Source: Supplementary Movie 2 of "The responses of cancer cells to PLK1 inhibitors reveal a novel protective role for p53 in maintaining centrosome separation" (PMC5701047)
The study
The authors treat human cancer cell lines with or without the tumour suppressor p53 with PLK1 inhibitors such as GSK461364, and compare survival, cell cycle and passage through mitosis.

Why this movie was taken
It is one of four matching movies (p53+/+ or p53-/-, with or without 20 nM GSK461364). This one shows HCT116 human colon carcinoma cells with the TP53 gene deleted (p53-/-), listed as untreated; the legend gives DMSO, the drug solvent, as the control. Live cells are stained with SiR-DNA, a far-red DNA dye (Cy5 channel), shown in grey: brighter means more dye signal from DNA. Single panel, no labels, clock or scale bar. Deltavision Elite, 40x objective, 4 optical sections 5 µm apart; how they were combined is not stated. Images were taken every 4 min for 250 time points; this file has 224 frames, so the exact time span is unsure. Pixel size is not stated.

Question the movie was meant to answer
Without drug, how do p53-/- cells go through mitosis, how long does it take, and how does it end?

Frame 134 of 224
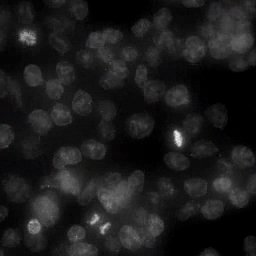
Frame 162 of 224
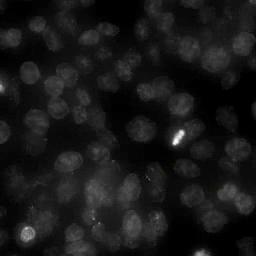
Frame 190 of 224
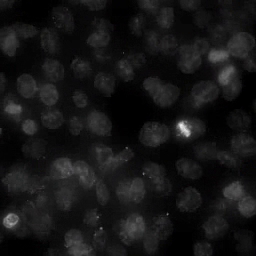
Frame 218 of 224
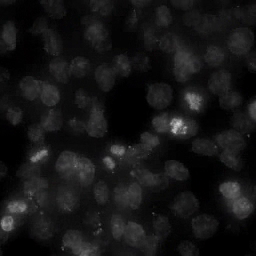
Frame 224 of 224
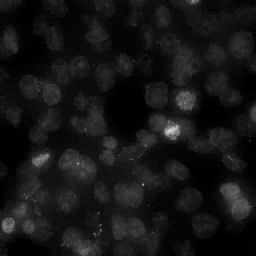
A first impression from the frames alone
An untreated p53-null cell holds a plate for hours, then loses chromosome order without leaving mitosis. Seen: the cell is ragged at 115 and a tight edge-on plate from about 133-134, still a bar at 172-173. From 183-185 chromatin lies off both faces of the bar. It is a cluster of clumps at 211-218 and partly a bar again at 224, always condensed, for nominally over 7 h. Established: long metaphase holds can cause cohesion fatigue. Inference: the original fault kept the checkpoint on, and scattering came second. The partial regathering at 220-224 suggests a spindle that can still move chromosomes, which argues against complete spindle collapse. It is striking because no PLK1 inhibitor was added and a direct neighbour divides at 205.

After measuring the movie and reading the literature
One undrugged cell's chromosome line-up holds, then unravels
In a control movie without the study drug, 1 of 23 dividing cancer cells that were checked lined its chromosomes up, held them for about two and a half hours, then lost pieces from both sides and was still stuck when the movie ended, while the 20 that finished took about half an hour on average.

What cannot be tested here comes first: no kinetochore, pole or checkpoint marker was imaged, the fate is unknown, and this is one cell of 23 mitoses scored by eye in this movie.

What is seen is solid. The cell enters mitosis at 114-115, takes about 76 min to gather its chromosomes, and holds a tight plate from about 133 to 172. At 173-175 pieces leave both faces, ten frames earlier than the first reader said. A bar persists, then becomes a round cluster by 209-216, and partly regathers by 220-224. Comparing only edge-on frames of this cell, off-face signal rises from 0.064 to 0.180, so tilting is not enough. That number does not separate cells from each other: normal, dimmer plates scored 0.06-0.25. The DNA stays condensed with constant signal for at least 440 min.

Twenty complete mitoses in the movie took a median of 34 min to anaphase, close to 30 min published for HCT116. The paper says all untreated cells examined divided normally; Fig 6B ends at 100 min, and its dye-free DMSO curves in Fig 5 leave no arrested tail. The movie thus holds an exception that the paper neither plots nor mentions in the passages read.

Alignment, long hold, a few pieces lost, then many, with mitosis persisting, is the sequence in PMC3149067, and 240 min to scatter falls within its range. Cohesion fatigue is the best reading, by inference. Spindle or attachment failure with intact cohesion is the main rival. One clear drug-treated p53-null cell in Movie 4 also aligns and then scatters, which fits published metaphase collapse under PLK1 inhibition.

Why the cell held its plate is open. Mitoses lengthen through this movie (rho 0.58, p=0.008, n=20), and cumulative light can slow mitosis. But the other untreated movie shows no clear lengthening (rho 0.28, p=0.43, n=10) and no similar cell (0 of 10), and SiR-DNA with light did not lengthen mitosis elsewhere. Stress and a rare intrinsic error both remain possible. Nothing connects the event to p53.

Overall: a genuine exception in a control movie, most likely a known kind of event, of modest interest. Counting such cells in both genotypes at lower light exposure would be the next step.

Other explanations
1. Intact plate that only tilts: about 3%. Pieces are resolved off both faces at 175 and 184-185, and edge-on frames of the same cell differ before and after.
2. Unaligned chromosomes from the start: about 7%. Edge-on frames 136-172 show no satellites; one or two hidden above or below the plate cannot be excluded with sections 5 µm apart.
3. Spindle or attachment failure with cohesion intact: about 20%. For: the round cluster at 209-216 has no axis. Against: a bar persists about 20 frames after the first pieces leave and partly re-forms. PMC3149067 reports pole defects that follow scattering.
4. PLK1-inhibitor-type metaphase collapse: under 5%. It looks the same (PMC6599003; one clear Movie 4 cell), but no drug is listed and the neighbour divides.
5. Merging with the overlapping neighbour nucleus, or death: not supported; plate signal stays constant.

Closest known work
Nearest, opened: PMC3149067, chromosome scattering after extended metaphase in HeLa and RPE1. Same order, timescale and persistence; there the arrest was imposed and single chromatids were shown. Left as new: only that one HCT116 p53-/- cell did something similar without deliberate arrest, without a marker to prove it is the same process.
Opened, passages: PMC3492190 (proTAME: delay, a few then many chromosomes detach, checkpoint reactivated); PMC6599003 (metaphase collapse under PLK1 inhibition, SiR-DNA movies); PMC5087681 (parental HCT116 breakdown to anaphase, median 30 min); PMC10620154 (blue light slows alignment and mitosis in RPE1, from about 20 to 29 min, increasing with exposure).
Opened: PMC10509460 (light plus SiR-DNA gives anaphase bridges, no overall mitotic lengthening).
Not opened: PMC5962532 (SiR-Hoechst, DNA damage responses and G2 arrest), PMC5732777 (PARP inhibitor, anaphase delay and cohesion loss).

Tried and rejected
First tracker gave no output and was rewritten. Aspect-ratio screens for plate-then-scatter cells mostly flagged interphase nuclei or cells tipping before division and missed the index cell; not used as negative evidence. Off-face signal as a between-cell measure failed its control: normal plates gave 0.06-0.25, so it is kept only within the cell. Lengthening of mitosis with time, seen in Movie 2, was not significant in Movie 1, so a general imaging effect was downgraded. Durations were read by one observer, to about 1-2 frames. Tilt, cuts, bleaching, nuclear merging and death were rejected. Searches for spontaneous undrugged cases found none, but cover only titles and abstracts.

